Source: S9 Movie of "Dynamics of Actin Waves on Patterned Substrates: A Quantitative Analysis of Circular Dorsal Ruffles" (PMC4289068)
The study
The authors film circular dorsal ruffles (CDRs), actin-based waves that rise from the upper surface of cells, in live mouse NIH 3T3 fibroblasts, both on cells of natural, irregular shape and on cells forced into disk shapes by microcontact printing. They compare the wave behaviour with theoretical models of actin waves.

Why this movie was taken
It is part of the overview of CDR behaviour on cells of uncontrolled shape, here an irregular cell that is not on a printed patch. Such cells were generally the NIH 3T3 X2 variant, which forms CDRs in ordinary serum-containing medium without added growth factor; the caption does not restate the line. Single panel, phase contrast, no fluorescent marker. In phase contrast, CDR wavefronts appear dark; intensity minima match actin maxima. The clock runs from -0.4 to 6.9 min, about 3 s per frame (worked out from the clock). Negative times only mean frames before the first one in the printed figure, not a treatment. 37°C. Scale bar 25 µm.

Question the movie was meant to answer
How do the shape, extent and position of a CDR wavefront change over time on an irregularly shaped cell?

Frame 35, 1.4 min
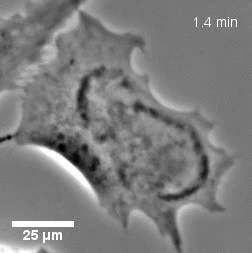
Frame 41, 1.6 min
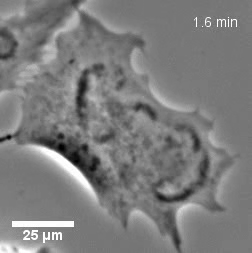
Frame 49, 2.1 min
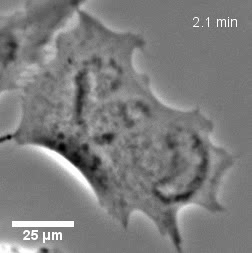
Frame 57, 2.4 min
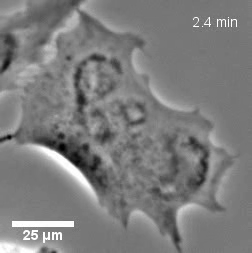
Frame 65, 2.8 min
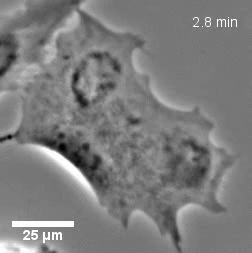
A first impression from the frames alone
The strongest activity moves around the two daughter lobes in opposite senses, like a counter-rotating pair born at a wave break. Seen: in the upper lobe the darkest front is first on the granular-body flank (about 1.4-1.6 min), then the cap (2.3-2.4), then the side facing the concave edge (3.2-3.7). In the lower lobe it passes from the process-facing front (1.6-2.1) to the spiky side (2.4), then to clumps behind it (3.0-3.2), then to the waist side (4.1-4.6). The two sequences are mirror images, and both end toward the concave-edge side. Free ends also hook inward at 1.6 min. Established: a broken front in an excitable medium can leave two free ends that curl in opposite senses. Inference: the pinch may have seeded a short-lived pair of rotating waves, which the notes describe only as separate healing and fading events. Neither lobe shows a full turn, so guidance by the edge or chance patchiness remains possible.

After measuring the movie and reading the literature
Opposite turning of ruffle halves not shown
After an actin ring on one mouse cell split in two, the darkest part of each half changed sides, but measured from each half's own centre only one half shifted steadily, so the two do not form a pair of waves turning in opposite senses.

A circular dorsal ruffle on one irregular fibroblast pinches at its waist into two lobes. The first reader saw the darkest part of each move around its lobe, in opposite senses, and proposed a pair of rotating waves born at a break.

What fails comes first. A pair needs a definite, opposite sense in both lobes, and the upper lobe does not give one. To frame 65 its dark flank shifts slightly anticlockwise, by about 35 degrees, the wrong way. The mean direction then flips across the lobe while its strength is nearly zero, and moving the centre by 1.5 pixels decides the sign. The flank is still dark while the cap and the concave-edge side fill in where they stand. A weak clockwise pattern drift is the one measure for the reader here. Neither lobe completes a turn, so phase singularities could not be tracked.

The lower lobe does shift. Its weight moves anticlockwise by nearly 100 degrees, almost all in about 1.1 minutes, under every centre shift tried. Both ends of the arc advance, though it also breaks and its lower end fades first. Then the front is lost in a filled patch. Whether this is a brief turn of the wave or uneven fading of a closing ruffle is untested; I favour uneven fading.

The opposed senses are plain only about a fixed point. That is weak evidence, because any lobe passing a point on its own path sweeps about half a turn. Both dark masses end 12-15 um away in nearly the same direction.

Other movies agree, within small numbers. In S4 a ruffle divides twice, and in 0 of 2 divisions do the daughters turn oppositely about their own centres; the signals there are weak, and one daughter shows a large one-sided shift. Its daughters become rings and shrink. The S7 spiral, measured the same way, turns at about one or more revolutions in ten minutes in one sense, so the method sees rotation. S7 also shows an arc hooking in at both ends, as the lower arc does here.

The paper prints this cell in Fig. 3D only to 0.9 minutes, as a ruffle dividing into two arcs. It describes closing, translocation, partial decay and rare spirals. A later paper separates closing fronts from a spiral regime. What is left is a one-sided shift in 1 of 2 lobes of 1 cell. Phase contrast cannot say whether actin or height changed. The proposed counter-rotation is not supported.

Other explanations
1. Real but partial wave turn in the lower arc alone: about 22%. For: +97 deg, 100% of centre shifts, both arc ends advance. Against: under a third of a turn, frames 35-52 nearly still, pattern correlation 0.0 at frames 60-75, then the front is lost; uneven fading gives the same angle change.
2. Counter-rotating pair born at the pinch (first reader): about 4%. For: opposed fixed-centre sweeps, weak -0.4 deg/frame clockwise pattern drift in the upper lobe, curled ends. Against: upper vector goes the other way to frame 65 and then flips without a definite sense; no full turn in 2 of 2 lobes; 0 of 2 S4 divisions. A single open arc already has two oppositely curling ends, so one sense per lobe is not required (inference).
3. Imaging artefact, drift, focus or height effects: about 4%. Against: drift 0.6 px or less, no repeated frames. Late dark blobs may be height.

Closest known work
PMC4289068 (opened; source, nearest): same cell dividing into arcs; closing, translocation, partial front decay and rare spirals elsewhere. Left over: only the description that the lower arc's weight shifts about 100 deg before collapse, and that the daughters do not turn oppositely.
PMC5481797 (opened at passages): NIH 3T3 and X2 experiments and a bistable model in which expansion and shrinkage are counter-propagating fronts; a separate wave-unstable regime gives spirals and break-up that typically fail to shrink as rings. Differs: both lobes here collapse, and no pair from a waist pinch appears in the passages read.
PMC2851664 and PMC5902610 (not opened; abstract openings only): circular actin waves in Dictyostelium; recurrent travelling CDRs.
Five searches found no paper on counter-rotating daughters of a divided CDR; this covers titles and abstracts only.

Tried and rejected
Fixed-centre sweeps as evidence either way: a translating lobe gives about 180 deg by construction; S4 gives -201, -188, +218, -160. My first account, that the lower lobe shows no turn about its own centre, was dropped after the jitter test. Lower-lobe drift of 5-6 deg/frame after frame 70: no front is left. Automatic lower segmentation includes dark interior texture. Lobe masks are hand-placed; shifts of 1.5-3 px tested. Longest-arc tracking jumps between fragments and is only supportive.

